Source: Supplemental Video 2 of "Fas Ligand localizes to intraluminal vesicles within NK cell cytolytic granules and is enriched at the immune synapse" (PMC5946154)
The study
The authors stably express fluorescent FasL in the human NK cell line YT and examine where it lies inside the cell relative to other markers, at rest and when the cells meet target cells. The targets are 721.221 cells, a human B cell line lacking MHC class I, which allows NK cell activation and target killing.

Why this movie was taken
It is a live confocal time-lapse of YT cells meeting 721.221 cells. Green is GFP-FasL and red is mCherry-CD63 (CD63 is a protein of the limiting and internal membranes of multivesicular bodies), both in YT cells; green plus red overlap appears yellow. Blue is the Coumarin-blue dye loaded into the target cells. One merged panel. The caption gives 0 to 12 min after contact, 40 frames at 20 s intervals; the printed clock runs from 0 to about 13 min. Scale bar 5 µm.

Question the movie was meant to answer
Where are FasL and CD63 in a living NK cell in contact with a target cell, how do their positions compare, and do they change over time?

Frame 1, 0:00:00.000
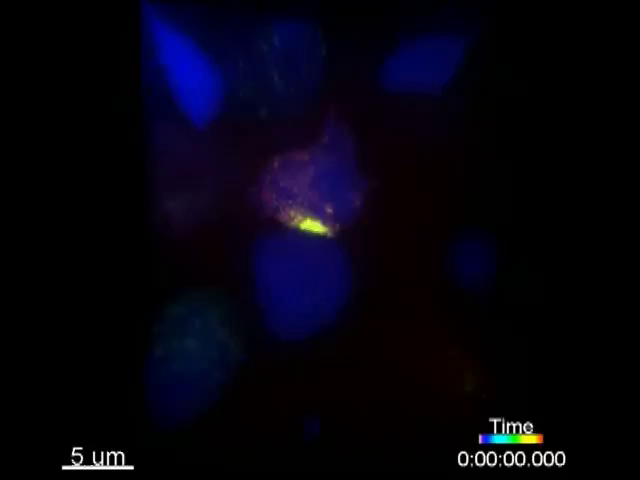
An NK cell has formed a conjugate with a 721.221 target and has already polarised: most of its GFP-FasL and nearly half of its mCherry-CD63 lies in one dense, double-labelled cluster, about 3 µm long, just inside the membrane touching the dye-loaded B cell. From other work, NK cells hold FasL in secretory lysosomes that may resemble multivesicular bodies, but some studies find it only partly overlapping CD63, or in lighter vesicles than perforin (PMC2647539, PMC8733945). On activation, lytic granules converge on the centrosome along microtubules, and the centrosome moves to the synapse (PMC9088006). Fusion there would put FasL on the surface, where it can trigger Fas on the target.

The experiment asks whether FasL travels with CD63 or in separate carriers. Here the two coincide in the cluster, although its saturated brightness and the resolution cannot show whether they share single vesicles. Smaller puncta remain scattered through the cytoplasm, mostly toward the synaptic side, some richer in CD63, so convergence is probably incomplete. Because the cluster is present at time zero, its initial recruitment was missed. Nothing here shows fusion, and the target is still rounded and retains its dye, with no visible sign of death. Dye signal also overlaps part of the NK cell, perhaps from another target above or below it or from dye transfer.

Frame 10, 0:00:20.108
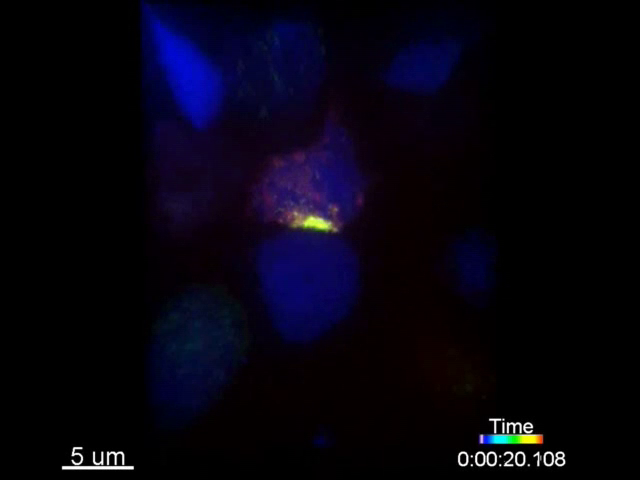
The NK cell keeps its FasL- and CD63-bearing organelles docked at the synapse while the contact itself is slightly remodelled. Over this single 20-second step the target shifts sideways by roughly half a micrometre and its contact face changes angle. The double-labelled cluster turns with it, from oblique to nearly parallel with the target surface, without dispersing or drawing back. Moving together in this way fits organelles held near the synaptic membrane, probably gathered around a docked centrosome and confined by cortical actin, though rotation of the whole conjugate could carry them passively.

GFP-FasL and mCherry-CD63 reorient together, as expected if they share a compartment, but this still cannot resolve individual vesicles. The smaller puncta, including the CD63-richer ones, are rearranged around the cluster, yet 20 seconds is too long to track each one, so net delivery to the synapse is not established. The target retains its dye and shows no blebbing.

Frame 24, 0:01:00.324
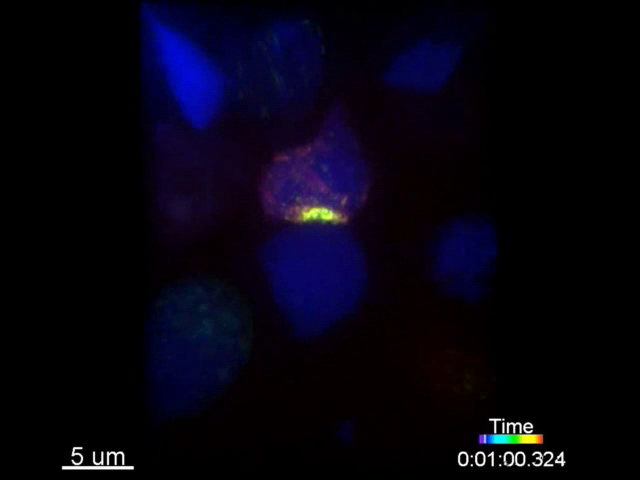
The NK cell keeps its lytic organelles at the synapse while their arrangement loosens. The double-labelled cluster, a compact, slightly tilted wedge at 20 s, changes little by 40 s, then by 1 min levels with the contact and opens into a low arc with bright lumps around dimmer gaps. Its length stays close to 3 µm, so organelles probably shift within the pool rather than spread along the contact membrane, although a small turn of the conjugate or a focus shift could also reveal this structure.

GFP-FasL and mCherry-CD63 still coincide in the core, while the flanks are relatively CD63-rich. Their proportions therefore vary across the pool, perhaps between organelles, but the movie cannot resolve single vesicles. The NK cell's side margin draws in and its rear remains pointed, with CD63-rich structures still far from the synapse, so recruitment remains incomplete.

The dye signal follows the NK cell's outline into its rear point, making dye uptake likelier than an overlying target. The conjugated target remains dye-filled, with no blebbing.

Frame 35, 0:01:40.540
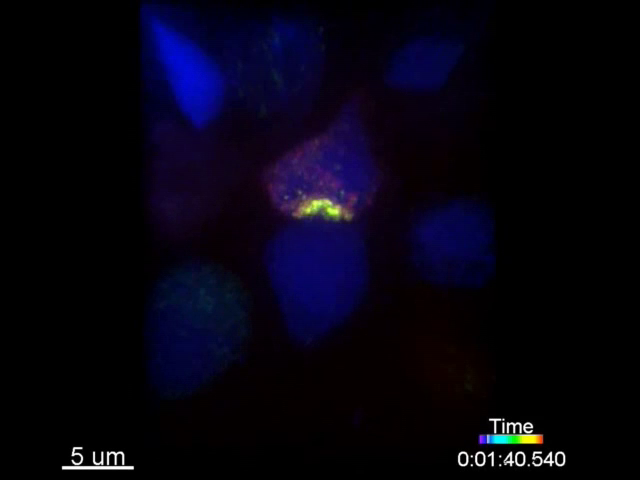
The NK cell holds its lytic organelles at the synapse but reshapes the pool from a flat layer into an arch. By 1:20 the double-labelled cluster is thicker, and by 1:40 its middle sits roughly half a micrometre farther into the cytoplasm while both ends stay near the contact. The pool also lengthens along the contact from about 3.2 to 3.6 µm, so it is spreading as well as bending.

The space under the arch is dim for both NK markers and shows little target dye, so a simple bulge of the target probably does not fill it. Central organelles may have shifted back around the centrosome, or the NK membrane may have folded inward; a ring seen obliquely would look similar.

GFP-FasL and mCherry-CD63 bend together, supporting shared or tightly tethered carriers. CD63-rich flanks and small puncta, some FasL-positive, remain just behind the arch, but their delivery is not resolved. The NK cell's rear tapers further and tilts, so its cortex is still remodelling, while the target keeps its dye without blebbing.

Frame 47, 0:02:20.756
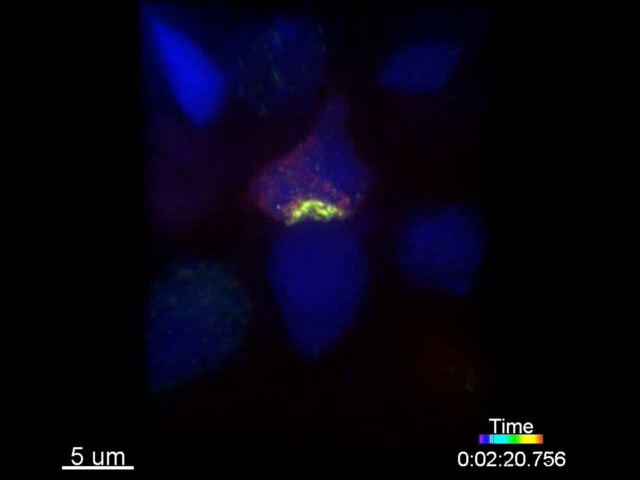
The NK cell keeps its lytic organelles docked and has probably still been adding to them, while their arrangement and its own body continue to change. Since 0:20 the pool's summed FasL signal has risen by about a fifth and its CD63 signal by about a seventh, while the rest of the cell dims by roughly a tenth for both. Some late recruitment is therefore likely, though single deliveries are not resolved and early saturation exaggerates the rise in FasL.

The arch persists through 2:00, so it outlasts a single time point. By 2:20 its crown is lower and broader, and a second double-labelled strand partly fills the space beneath, leaving small dim gaps. GFP-FasL and mCherry-CD63 follow the same strands, while CD63 still extends farther behind and beside them.

Most of the NK cell's CD63-rich structures lie on one side of its body. The smoother dye-filled region opposite, extending toward the rear, is probably mostly nucleus, which excludes organelles. The rear narrows into a neck and swings sideways by about a micrometre, roughly twice the pool's own shift, so part of the movement may be the whole conjugate turning. The target lengthens slightly away from the contact, but retains its dye without blebbing.

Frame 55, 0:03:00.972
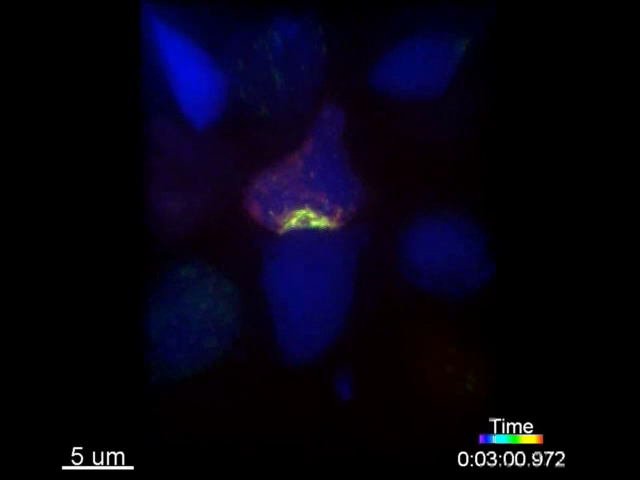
The NK cell and its target move as a coupled unit while the NK cell keeps its lytic organelles docked. Both cells shift by about 0.5-1 µm, mostly by 2:40, and the double-labelled pool travels with their contact; nearby cells move in other directions, so stage drift alone is unlikely. Adhesion probably holds the conjugate together, while the pool stays tethered to the synaptic cortex.

Within the pool, the arch keeps its form, but its crown sharpens and, by 3:00, a strand along the contact encloses a small dim gap. GFP-FasL and mCherry-CD63 follow both strands, with CD63 still richer at the flanks. Organelles may surround a centrosomal zone, though an obliquely viewed ring remains possible; no release is resolved.

The NK cell's rear neck persists. The target narrows slightly but keeps its dye without blebbing; the small dye-filled body becoming clearer beyond its far end is separate and cannot be called a fragment of it.

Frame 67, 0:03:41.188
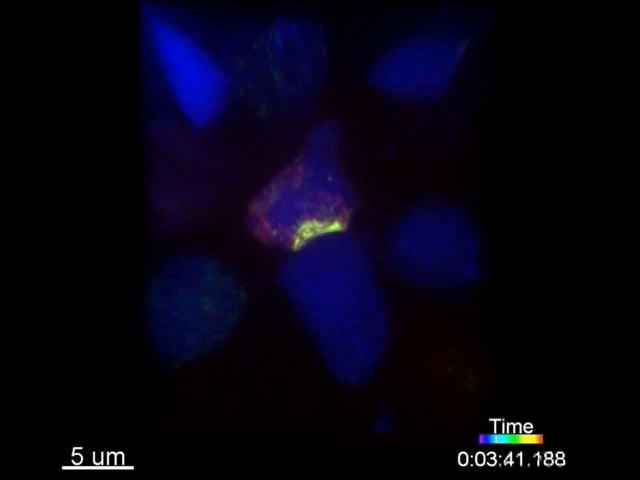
The NK cell keeps its lytic organelles aligned with the contact while the target pivots around it. The target's far end swings by nearly 4 µm over two successive steps, and the contact tilts clearly by 3:41. The double-labelled pool tilts with it, by about 20°, though the NK rear does not swing to match. This strengthens the case for anchorage at the synapse over rotation of the whole conjugate.

By 3:41 the arch has merged into one continuous, concave band along the target's rounded end, with most of the dim space beneath it gone. The pool's area barely changes, at about 3.7 µm², so this is reshaping rather than tighter packing; organelles were probably pressed toward the synaptic membrane as it bent inward, though a new viewing angle could contribute. GFP-FasL and mCherry-CD63 reshape together; CD63-richer structures still curve behind the band and along the NK cell's sides.

The NK rear draws in by about a micrometre. The small dye-filled body moves with the target's tip, so it may be tethered to it, contrary to my earlier reading as separate. The target remains dye-filled without blebbing.

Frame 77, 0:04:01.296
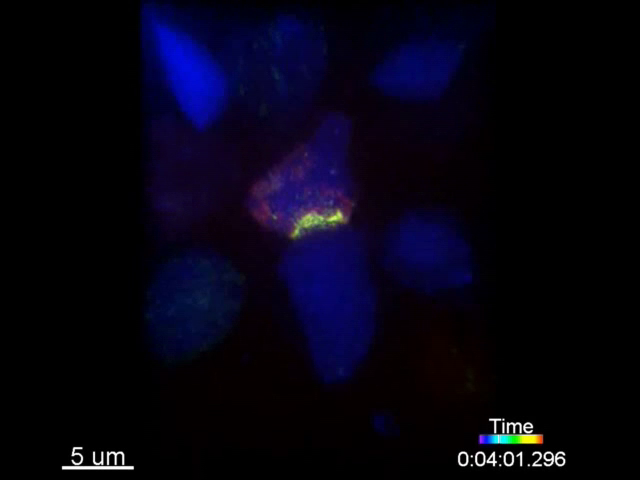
The NK cell keeps its lytic organelles docked while the synapse shifts about 0.7 µm toward the NK cell's body and the target swings partway back. The target's far end returns by just over a micrometre and the double-labelled pool levels slightly with the contact. The NK rear instead lengthens by under a micrometre and leans sideways, reversing its recent draw-in. Cortical contraction and protrusion probably pull on the conjugate while the pool stays coupled to the contact.

The concave band opens into a finer, more ragged texture and dims a little, with a bright crest and dimmer, partly FasL-rich material on its target-facing side. Organelles may have shifted slightly from the membrane, or some FasL may lie at the synaptic membrane; tilt or focus could mimic either, and release is not resolved. GFP-FasL and mCherry-CD63 still share the crest, with small FasL-positive puncta behind it and CD63 richer at the sides.

The small dye-filled body does not follow the target's tip this time, which weakens my tethering suggestion. The target remains dye-filled without blebbing.

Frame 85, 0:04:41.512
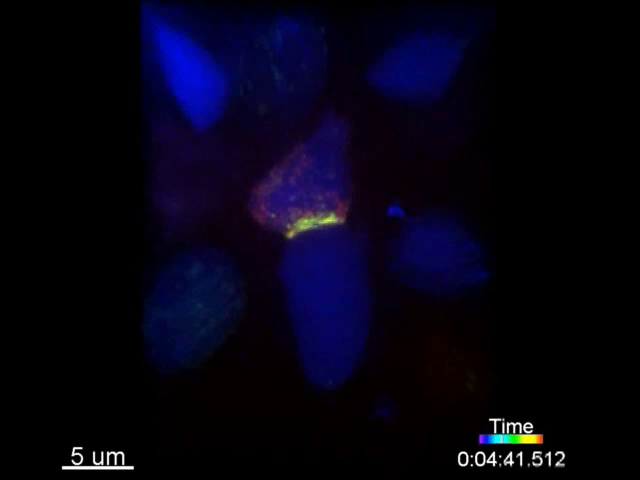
The NK cell draws its lytic organelles back into a thinner layer along the synapse, so the loosening in the last note was brief. By 4:21 the ragged crest has levelled, and by 4:41 the double-labelled pool forms a smoother band of roughly parallel strands following the target's rounded end. The dimmer FasL-rich material on its target-facing side is no longer distinct, which weakens the idea of FasL persisting at the membrane there; most likely organelles repacked against the cortex, although tilt could contribute.

GFP-FasL and mCherry-CD63 flatten together, while CD63-richer structures still line the sides and the cytoplasm behind. The NK cell's flank beside the synapse draws in slightly and its blunt rear sharpens, so its cortex remains active while the pool holds position.

The target lengthens by about half a micrometre, remaining dye-filled without blebbing. A small dye-bright body, faint at 4:21, becomes prominent near an unconjugated neighbour; it may be debris or a protrusion entering focus, and is not evidence of killing here.

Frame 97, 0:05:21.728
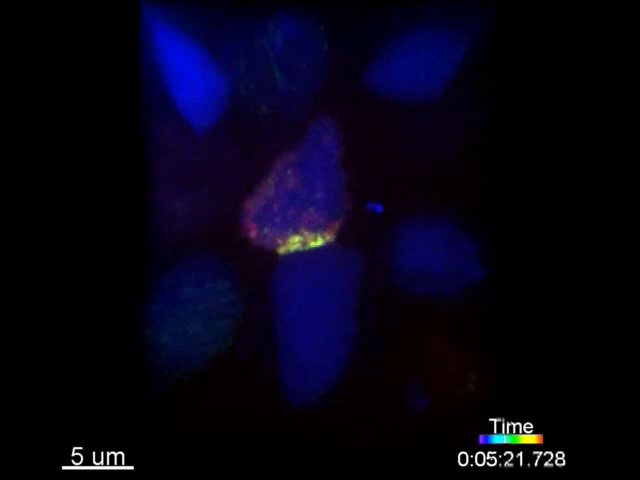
The NK cell's synapse moves toward the target and flattens, and the lytic organelles behind it spread back into a thicker, lumpier layer. By 5:01 the contact has advanced about 1 µm, carrying the target with it, while the NK rear follows less far, so the NK cell lengthens. Actin-driven protrusion probably pushes the synapse forward, although movement of the target could pull it.

The double-labelled pool now has a straight edge against the target and a ragged inner side with dim gaps, a form that persists at 5:21. Organelles probably repacked as the contact straightened, or more came into focus; the smooth band was transient. GFP-FasL and mCherry-CD63 still share the pool, with FasL-positive puncta behind it and CD63 richer at the flanks; no release is resolved.

The target's tip then swings about 1 µm sideways while the pool barely moves, again favouring anchorage. The target stays dye-filled without blebbing. The small dye-bright body fades, then reappears farther from the neighbour, making debris likelier than a protrusion.

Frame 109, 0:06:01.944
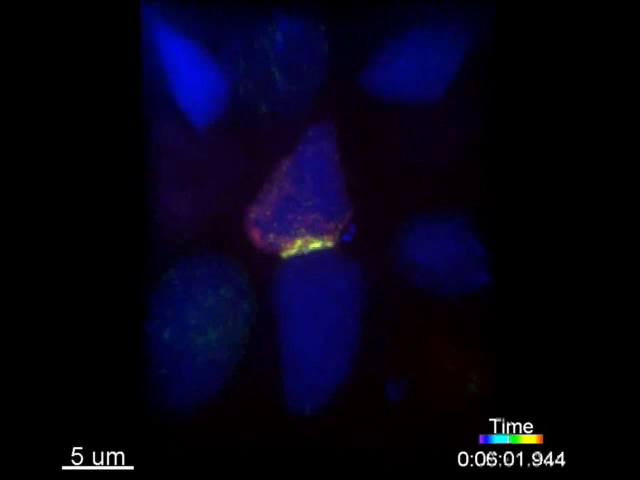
The NK cell packs its lytic organelles back against the synapse, then splits them again into strands. By 5:41 the thick, lumpy pool has thinned to a compact band. By 6:01 it forms overlapping, stepped strands with narrow dim gaps, so the pool alternates between packed and loose states while remaining docked. GFP-FasL and mCherry-CD63 stay together in the strands, and CD63-rich material still lies behind and beside them. Fewer FasL puncta are distinct in the cytoplasm at 6:01; delivery to the pool or a focus change could explain this.

The synapse and NK rear both shift slightly toward the target, and the rear narrows, probably through cortical contraction. The target lengthens by about half a micrometre but retains its dye without blebbing.

A neighbouring cell enlarges in view and shows scattered FasL puncta without a dense cluster. It is probably an unconjugated NK cell, though focus may contribute. It shows no clear CD63 signal, so it offers a contrast for FasL alone and says nothing about where CD63 lies at rest. The dye-bright body, if it is the same one, now lies against the NK flank, consistent with drifting debris.

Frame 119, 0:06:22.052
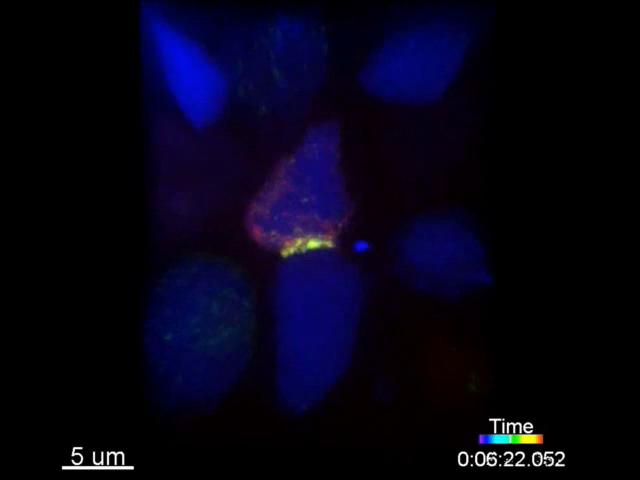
The NK cell holds its lytic organelles at the synapse in a nearly unchanged position, while the pool closes up again. The stepped strands seen at 6:01 merge over this 20-second step into a more continuous, slightly curved band with a ragged inner edge. Organelles probably shifted only locally beneath a stable contact, although a small focus change could also fill the gaps. GFP-FasL and mCherry-CD63 remain together in the band, and CD63-rich material still lies behind it and along the flanks. A few FasL-positive puncta are again distinct in the cytoplasm, which weakens my suggestion that their loss at 6:01 reflected delivery.

The NK cell's rear becomes blunter and its flank more indented, so its cortex is probably still contracting away from the synapse. The target's tip moves about half a micrometre sideways, but the pool does not follow; the target remains dye-filled without blebbing. The dye-bright body now lies about 1.3 µm away, clear of the NK flank, so any contact was brief, as expected of drifting debris. The neighbouring, probably unconjugated NK cell still has only dispersed FasL.

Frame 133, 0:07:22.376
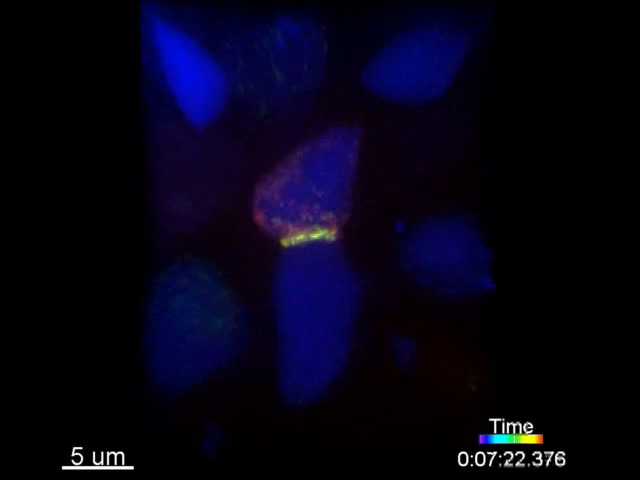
The NK cell shortens by about 1 µm and pulls its synapse toward its own body while keeping the lytic organelles docked. The contact moves back gradually by about 0.6 µm. The target's far end follows mainly in the last 20 seconds, so adhesion probably transmits the NK cell's cortical contraction to the target. The NK rear broadens and leans sideways by more than 1 µm, mostly by 7:02, without swinging the pool, further support for anchorage.

The double-labelled pool narrows progressively, already slimmer at 7:02, and by 7:22 is a thin, straight band with a narrow dim gap between strands. It now holds about 57% of the cell's visible FasL and 41% of its CD63, against about 70% and 50% at 3:00. Dispersal, release or more cytoplasm coming into view could each lower this share. Since the rest of the cell has not dimmed, bleaching is less likely. GFP-FasL and mCherry-CD63 flatten together; CD63-richer structures remain at both edges and behind, with small mixed puncta in the cytoplasm, so recruitment remains incomplete after seven minutes. Release is not resolved.

The target's contact end narrows toward the pool's width, perhaps under tension, but it keeps its dye without blebbing.

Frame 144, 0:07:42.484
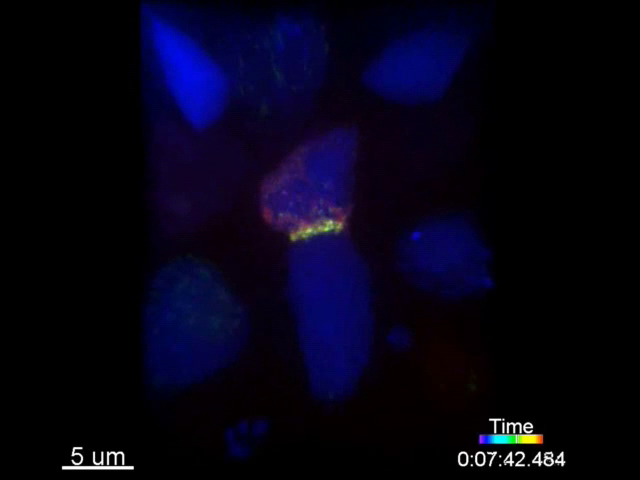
The NK cell keeps contracting around its docked lytic organelles while the target swings about the synapse. The target's far end moves sideways by just over 2 µm. The contact moves only about 0.8 µm, partly sideways and partly into the NK cell's territory, so the target pivots on a firm adhesion. The NK rear stays almost in place while its flank beside the CD63-rich cytoplasm draws in by about half a micrometre, which probably reflects cortical contraction that helps pull the contact along.

The double-labelled pool tilts a few degrees with the contact and stays a thin band, but becomes more granular and about a tenth dimmer. The whole NK cell's visible area and its FasL and CD63 signals fall by a similar fraction in the same step, so contraction out of the imaged plane or a focus change explains the dimming better than release. GFP-FasL and mCherry-CD63 remain together, with CD63-rich material at both edges and mixed puncta just behind; fusion is not resolved.

The target remains smooth and dye-filled without blebbing. The clustered small dye-filled bodies now visible beyond it are separate, so they are not evidence that it is fragmenting.

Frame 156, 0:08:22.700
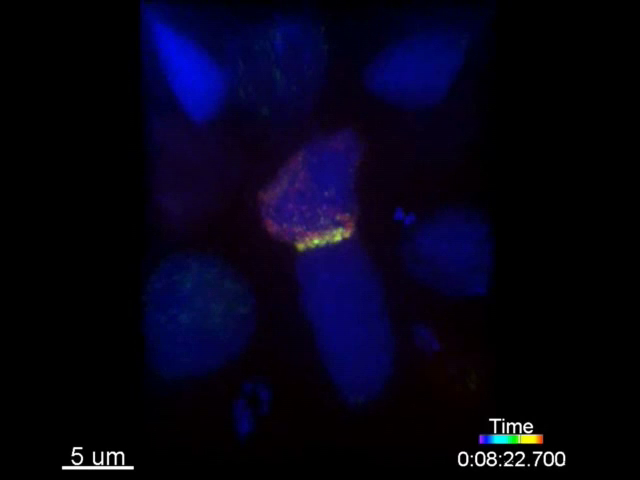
The NK cell reverses its recent pull and moves its synapse back toward the target, with its lytic organelles still docked. By 8:02 the contact has moved about 0.6 µm toward the target and about 0.4 µm sideways, then stays almost still. The target's far end keeps swinging through both steps, by about 2 µm in total, while the pool's tilt hardly changes. The target therefore pivots on a firm adhesion. The NK cell's visible area and its FasL and CD63 signals recover as it re-extends, so the last step's dimming was brief and not a loss by release. Relaxation of cortical contraction or actin-driven advance is probable, although the target could also be pulling.

The double-labelled pool remains a granular band and becomes slightly longer, probably as the contact widens. GFP-FasL and mCherry-CD63 stay together in it. CD63-rich material persists at both ends, separated from the band on one side by a small dim hollow, and mixed puncta are easier to see in the cytoplasm, perhaps through a focus change. Complete convergence and release are still not shown, and the target keeps its dye without blebbing.

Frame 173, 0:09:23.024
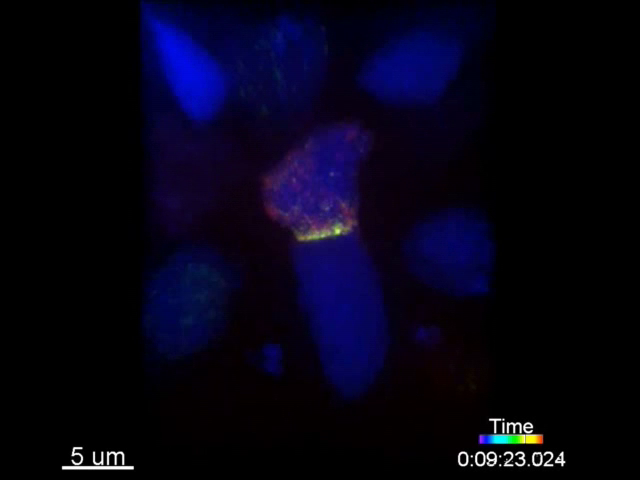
The NK cell thins its docked pool of lytic organelles into a narrow line along the synapse, in steps rather than at once. The granular band at 8:22 begins to level by 8:42. By 9:02 it is clearly thinner, with one bright double-labelled focus toward one end, and both features persist at 9:23. The pool's share of the cell's visible FasL falls to about 52% and of its CD63 to about 35%, extending a decline under way since about 3 min. Organelles may have pressed against the cortex or dispersed into the cytoplasm, and loss through fusion could also contribute. A neighbouring NK cell also shrinks in view by 9:02, so a focus change may account for part of this step, but the whole conjugated cell loses little FasL or CD63 signal.

GFP-FasL and mCherry-CD63 still share the line. CD63-rich and mixed puncta lie just behind it, with a few ring-like profiles, possibly larger vacuoles or chance groupings.

The contact moves about 0.4 µm toward the NK cell, whose rear corner extends sideways by just over half a micrometre, so its cortex remains active. The target's far end narrows slightly but keeps its dye without blebbing.

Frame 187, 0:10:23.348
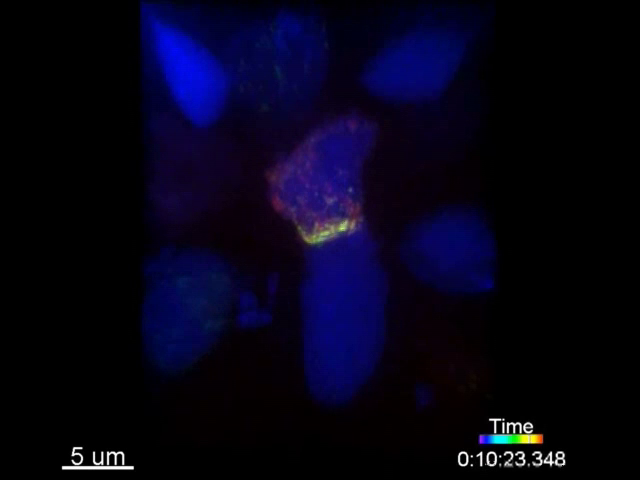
The NK cell spreads its docked lytic organelles back into several strands, so the thinning in the last note was at least partly reversible. The double-labelled line thickens slightly by 9:43 and clearly by 10:03, with its bright focus still near one end. By 10:23 that focus stands out less within a band of strands separated by narrow dim gaps. The pool regains its 8:22 area, but not that of the first minutes, and its share of the cell's FasL rises only to about 54%. Organelles probably redistributed along the synaptic cortex, although the whole cell brightens by about a tenth, so tilt or focus could expose more of the layer. GFP-FasL and mCherry-CD63 remain together in the strands; CD63-richer flanks and mixed puncta persist behind them.

The contact shifts sideways by about 0.4 µm and tilts by less than 10°, while the target's far end swings about 1 µm the other way and becomes blunter. The pool therefore follows the contact rather than the target's long axis. The NK body shifts with the contact and its rear lengthens slightly. The target still retains its dye without blebbing.

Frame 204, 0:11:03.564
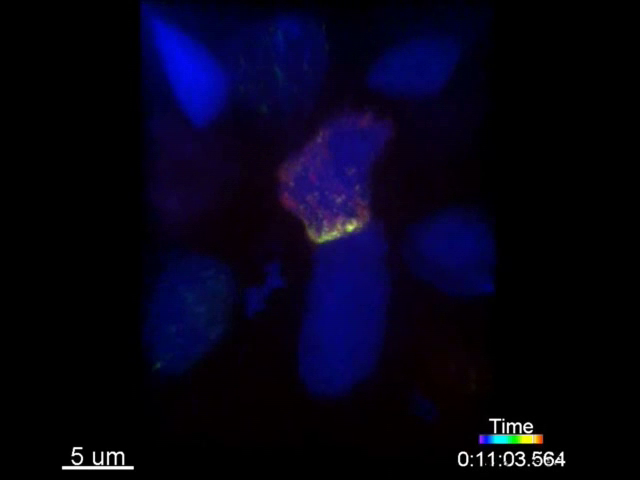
The NK cell repacks its docked lytic organelles into a thinner layer while its body shifts sideways. By 10:43 the separate strands have merged into a narrower granular band along the contact. At 11:03 the band keeps this form, with double-labelled lumps near the same end as the earlier bright focus. A subset of organelles may be tethered there, but this could also be a new grouping. Two other cells also look smaller, so a focus change may contribute, and the thinning is not evidence of fusion. GFP-FasL and mCherry-CD63 reshape together. Mixed puncta still dot the cytoplasm behind the band, so convergence remains incomplete after 11 minutes.

The contact moves about 0.6 µm sideways, mostly in the first step, while the rear corner extends about 1 µm over both, probably through cortical protrusion. The target's far end later swings slightly the opposite way, pivoting on the adhesion. A chain of small dye-filled bodies nears its flank at 10:43 and then separates, as drifting debris would; the target itself shows no blebbing or dye loss.

